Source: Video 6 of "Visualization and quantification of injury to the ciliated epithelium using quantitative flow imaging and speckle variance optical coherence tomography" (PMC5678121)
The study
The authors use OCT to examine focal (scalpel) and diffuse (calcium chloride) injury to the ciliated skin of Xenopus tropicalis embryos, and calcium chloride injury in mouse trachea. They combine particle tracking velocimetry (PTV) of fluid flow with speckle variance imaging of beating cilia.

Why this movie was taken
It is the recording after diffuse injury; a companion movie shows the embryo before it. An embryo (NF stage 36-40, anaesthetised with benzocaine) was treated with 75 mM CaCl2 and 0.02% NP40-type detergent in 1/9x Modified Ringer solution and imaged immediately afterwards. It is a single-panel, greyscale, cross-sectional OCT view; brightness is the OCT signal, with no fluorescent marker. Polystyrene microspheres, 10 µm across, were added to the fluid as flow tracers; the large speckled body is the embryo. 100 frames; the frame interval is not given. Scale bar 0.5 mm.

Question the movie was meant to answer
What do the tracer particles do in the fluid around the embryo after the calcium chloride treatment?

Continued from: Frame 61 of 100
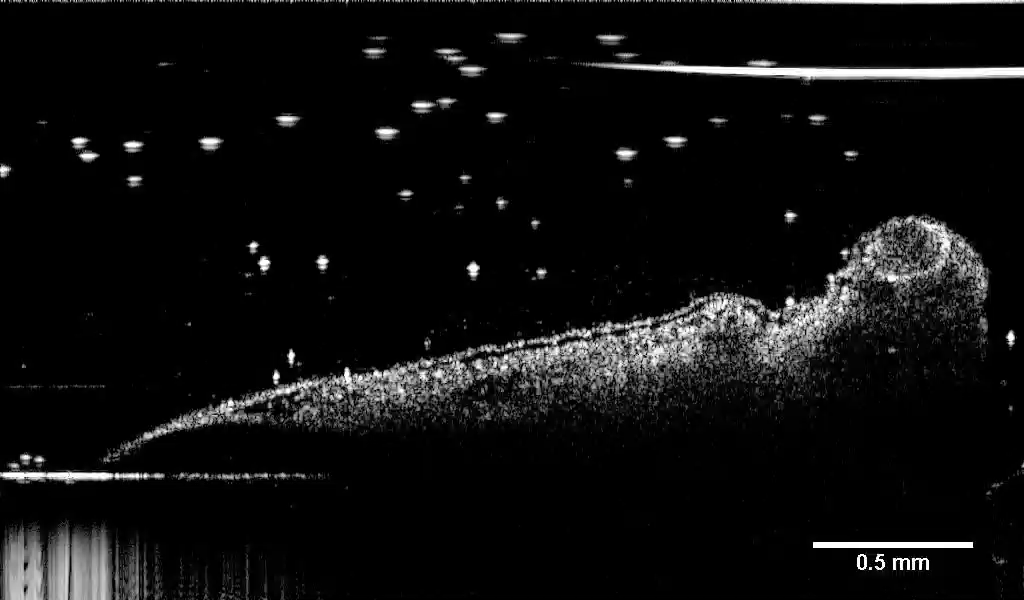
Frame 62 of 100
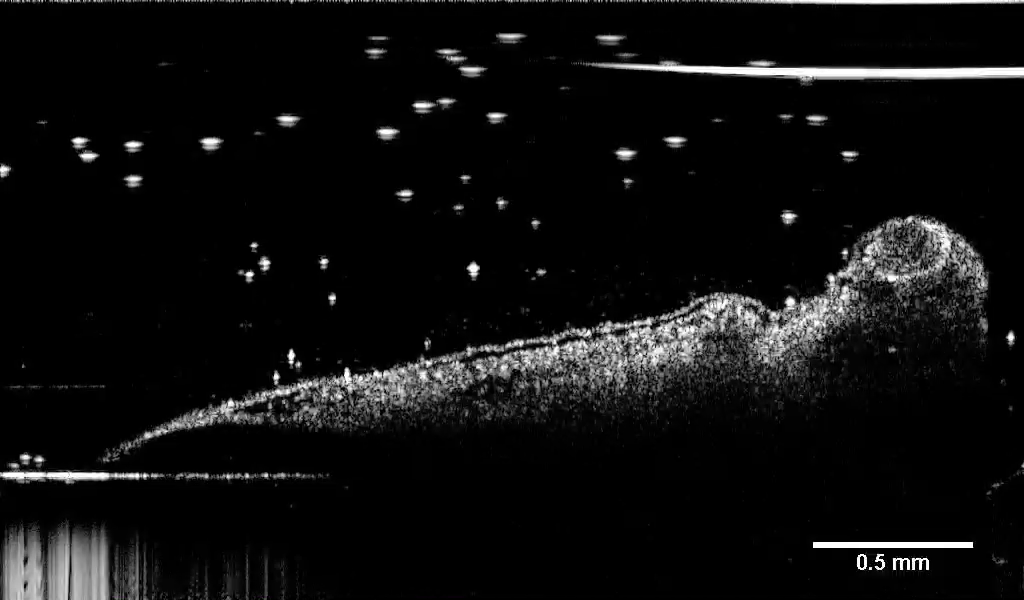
The skin still drives no directed flow over the trunk, and the beads there remain in the unusual view that began one frame earlier. Over the posterior trunk, two barely detectable beads become distinct almost in place while a neighbour dims, and a faint mid-water bead farther forward strengthens. Both posterior beads had already shown at frame 58 and then faded, so they were neither swept in along the skin nor newly arrived. This again looks like a small excursion of the scene relative to the optical section.

Within the plane, beads above the head edge tailward by a few micrometres at most, while several over the posterior trunk shift headward by a similar amount or less. Such opposed shifts have come and gone before with the same few-frame rhythm, so they are better read as wobble than as fluid converging.

Beads on the posterior epidermis and the continuous skin hold position in the plane, so any embryo movement must be small and mainly across the section. Deciliated or stalled trunk cells remain the likeliest reading.

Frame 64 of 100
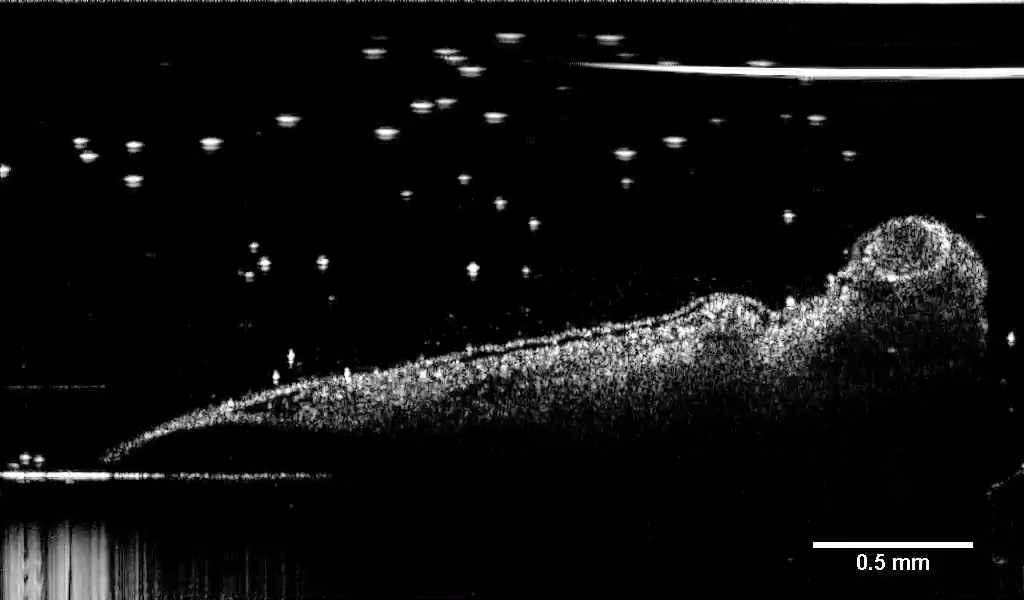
The skin still drives no tailward stream, and the abrupt part of this interval is a return of the optical section to its earlier place relative to embryo and fluid. In a single step, a bead over the trunk gives way to one about four or five bead diameters tailward, while a bead just above the mid-trunk epidermis fades, the faint specks over the skin rearrange and the trunk's speckle texture changes. The replacement bead then barely moves, so this is not a bead being carried by cilia. The switch roughly reverses the one at frame 61, which suggests a brief out-and-back movement of embryo, fluid or stage.

Afterwards one posterior trunk bead that had just become distinct loses about half its signal, and the bead beside the skin behind the eye, still in place, begins to dim. In-plane shifts over the trunk stay below about half a bead diameter and are now mostly tailward. Beads on the posterior epidermis hold position on continuous skin, still consistent with deciliated or stalled cells.

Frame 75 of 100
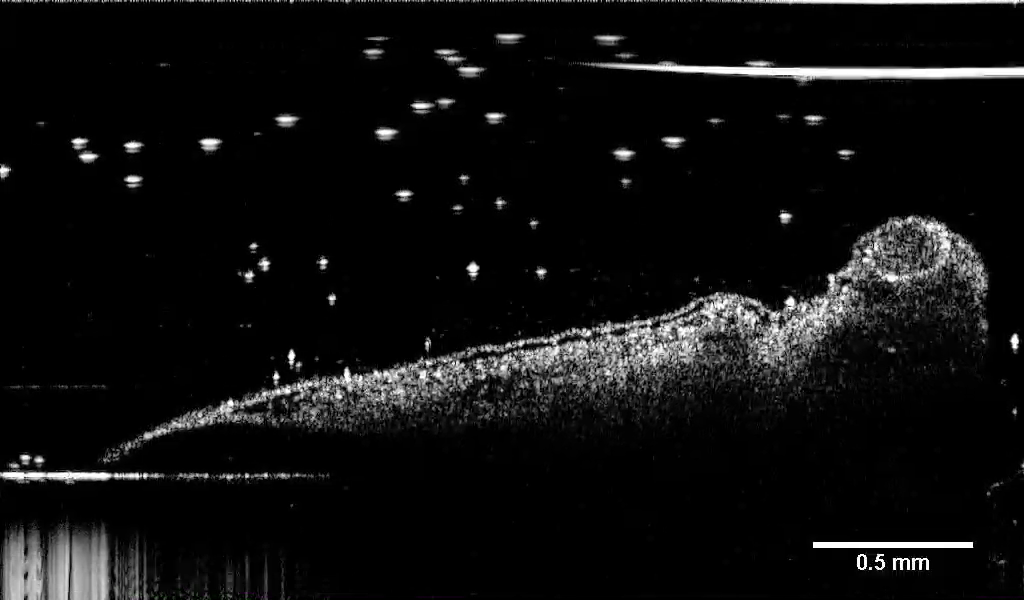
The trunk skin still drives no tailward stream, but the bead above the front of the head travels between two and three bead diameters tailward, while beads higher above and behind the head creep about one. The bead ahead of the face moves down and away by a similar one diameter in each direction. The faster motion close to the head again allows weak residual beating there, or a current deflected around the head.

The bead beside the skin behind the eye fades and is gone by about frame 70 without having moved along the skin. It has therefore left the optical section or been released across it, and can no longer serve as a local test of flow.

Over the trunk, several beads strengthen and weaken together every four to five frames. In the last steps the set seen at frame 61 returns: one bead gives way to another about four or five bead diameters headward, and the bead just above the mid-trunk epidermis reappears. Beads carried by cilia or a steady current would not keep returning to the same places, so this is regular wobble of the embryo, fluid or scan plane. Beads on the posterior epidermis stay fixed on continuous skin, still consistent with deciliated or stalled multiciliated cells.

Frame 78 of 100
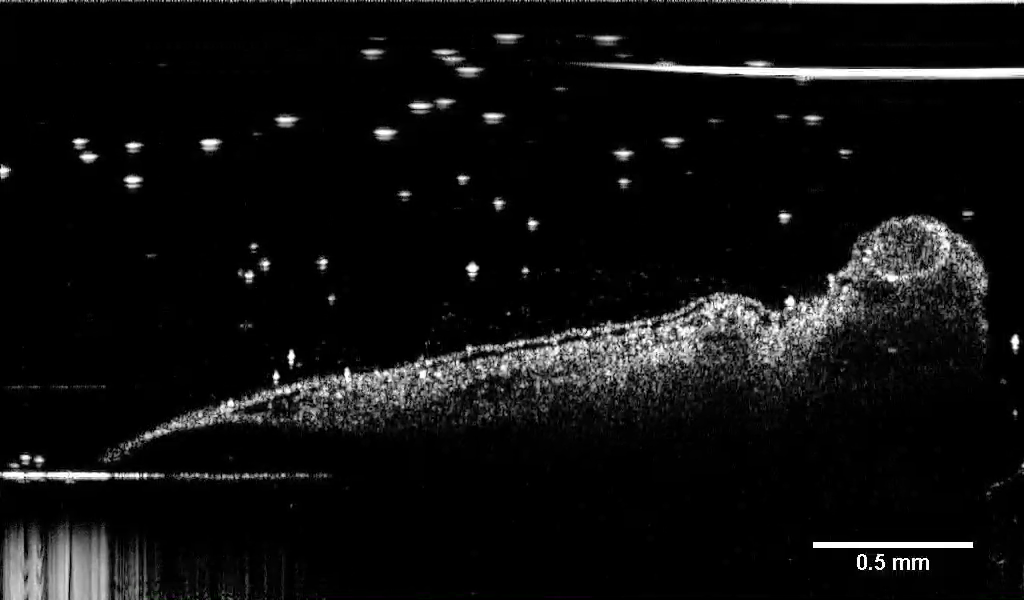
The trunk skin still drives no tailward stream, and the main change there is another shift between the optical section and the scene. The bead over the trunk that returned at frame 75 dims while its partner, four or five bead diameters tailward, becomes visible. For a moment both show faintly and no bead crosses the gap between them, which makes two separate beads much likelier than one being carried. The bead just above the mid-trunk epidermis fades again and the specks over the skin rearrange, reversing the frame 75 switch. This back-and-forth suits the same regular wobble, not ciliary transport.

The bead above the front of the head strengthens and also travels, by about one bead diameter tailward in three frames. Other beads above the head and trunk creep by less than half that, so the fluid nearest the head skin is still the fastest, though slow. Weak residual beating there or a deflected background current could drive it. Beads on the posterior epidermis and on the skin of the neck stay fixed on continuous skin, still consistent with deciliated or stalled cells over most of the body.

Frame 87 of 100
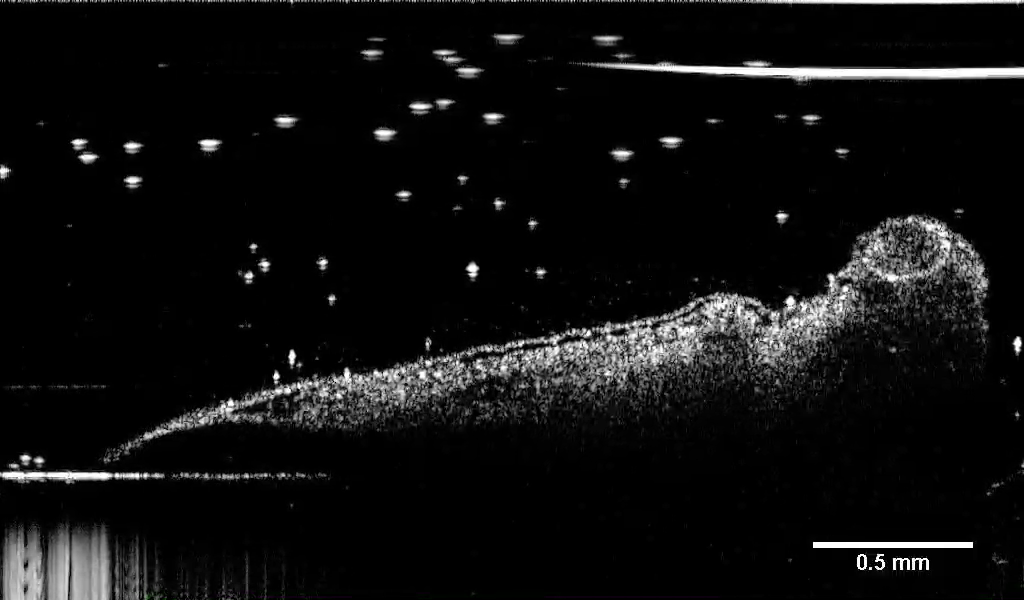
The skin over the trunk still drives no tailward stream, but a local residual flow over the head deserves weight. The bead above the front of the eye travels roughly two to three bead diameters tailward, while beads above the head and behind the eye creep about one and those farther back less. Meanwhile the bead ahead of the face moves slightly down and away. The front bead's pace is about what it has been since it entered near frame 9, so the flow is steady rather than a late burst. It is strongest near the head skin, so a few surviving cilia there could produce it, and I may have discounted frame 8's faster eye bead too readily at frame 20. The bead's brightness only fluctuates from frame to frame. A background current deflected over the head remains possible.

Over the trunk, the bead pair swaps visibility back and forth, most strongly at frame 87, thirteen frames after the last strong swap, and the bead above the mid-trunk epidermis comes and goes with it, again favouring wobble rather than transport. Posterior beads hold on continuous skin, still fitting largely deciliated or stalled cells.

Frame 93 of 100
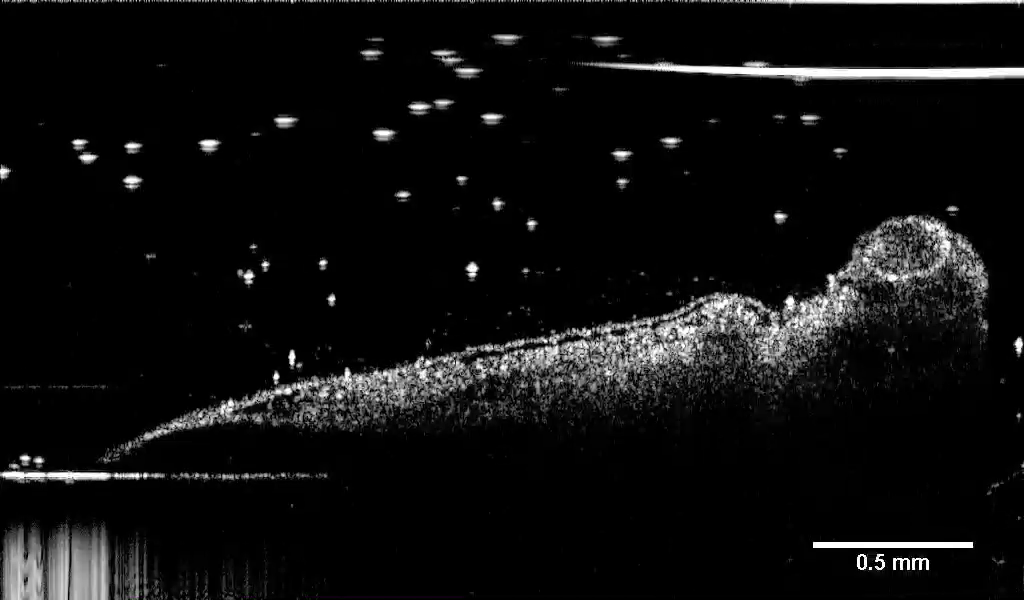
Surviving cilia on the head remain plausible, while the trunk skin still drives no tailward stream. The bead just above the front of the eye moves another roughly two bead diameters tailward and about one upward, along the head's curve and at the same pace as before. Its brightness keeps fluctuating, so the steady path is the better evidence. Beads higher above the head and behind the eye creep by less than one diameter, and those over the trunk and tail barely move.

Faster flow close to the head than farther out is what weak residual beating would produce. A background current squeezed over the bulging eye could look similar, and the bead on the skin of the neck stays fixed, perhaps held by mucus.

Over the trunk, the paired beads keep trading visibility in place, again favouring wobble. The continuous skin and stationary posterior beads still fit widespread deciliation or stalled cilia.

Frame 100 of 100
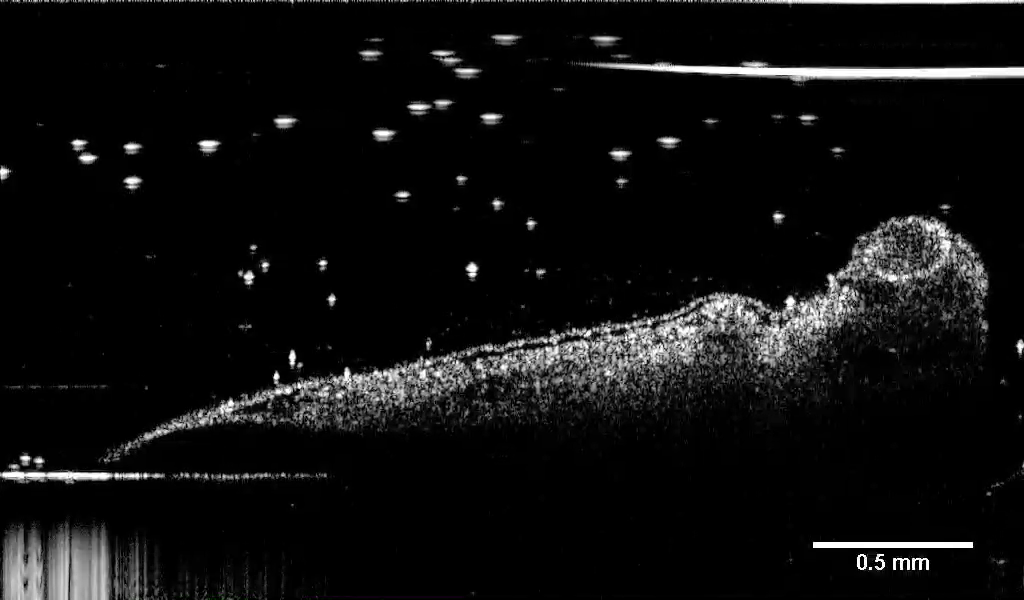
The movie ends with the trunk skin still not pumping, and with only a weak, local flow over the head. The bead above the front of the eye moves tailward by another two bead diameters or so, rising slightly along the head's curve at about the pace it has kept since early in the recording. Beads higher above the head creep about half a diameter, and those over the tail hardly move. A few surviving head cilia could explain this gradient, as could background current deflected around the eye.

Over the trunk, the paired beads and the one above the mid-trunk epidermis again change visibility in place, which fits wobble. Beads on the posterior skin and the neck stay fixed, though mucus may hold them.

Overall, the tracers mostly hover instead of streaming tailward, and over the trunk they move no faster near the skin than farther out. Together with the continuous epidermis, this suggests widespread loss of ciliary drive without visible skin detachment. Tracers alone cannot separate deciliation from stalled cilia; staining for cilia after imaging could.

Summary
In healthy Xenopus embryos, multiciliated skin cells sweep fluid from head to tail. Calcium with detergent severs their cilia just above the basal bodies, leaving the bodies in place (PMC12019409). Here trunk skin drove no strong stream at any time from frame 1 to 100, and the superficial layer stayed continuous.

Flow was weak but not zero. A bead close above the front of the head travelled about 230 µm tailward between frames 9 and 100. Beads above and behind the eye crept roughly 100 µm, those above the neck and front trunk 40–70 µm, those over the mid-trunk 15–30 µm, and those over the tail about 10 µm or less. Many beads over the trunk and tail also sank by about 5–17 µm, while the one behind and above the eye rose about 35 µm.

Bead pairs over the trunk swapped visibility in place about every four to five frames, with the strongest swaps from frame 35 onward thirteen frames apart. Free beads showed this rhythm best, but trunk skin shared it, so vibration of stage, fluid or embryo is likely. Some posterior beads were lastingly replaced, so slow cross-plane drift contributed too. The frame interval is unknown, so I cannot give speeds.

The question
After treatment, the tracers mostly hover and creep instead of streaming along the skin. In the companion movie before treatment, beads within 100 µm of the trunk skin moved about 7–10 µm per frame tailward and toward the skin, against about 1 µm high in the fluid. After treatment those near the trunk skin moved less than 1 µm per frame, no faster than beads farther out. Near the head the drop was smaller, from about 10 to about 3 µm per frame. The per-frame comparison assumes equal frame intervals; the loss of the fast near-skin layer over the trunk does not.

Companion speckle variance renderings agree: the discrete bright patches over head and trunk before treatment, probably multiciliated cells, are mostly lost afterwards. Display scaling could differ, and neither method separates deciliation from stalled cilia, or weak residual beating from background current.

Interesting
First, drift is fastest close to the head throughout, not only late. Some head cilia may have survived, or a current may be deflected there. Confidence is moderate for the pattern and low for the cause. Acetylated-tubulin staining could map remaining cilia; a killed embryo would control for background current.

Second, a bead ahead of the face moves about 95 µm away and 110 µm down from frame 17 to 100, while beads above the head move tailward. A uniform current cannot explain both. Before treatment beads also moved down the face, so this may be a weak remnant of ciliary flow, or circulation. Volumetric tracking with and without an embryo would help.

Third, faint specks persist above the front trunk skin, and some beads on the skin never move. Retained mucus or shed material might hold them once clearance fails. Confidence is low, since specks may be out-of-plane beads. Lectin staining, or imaging without beads, could test this.

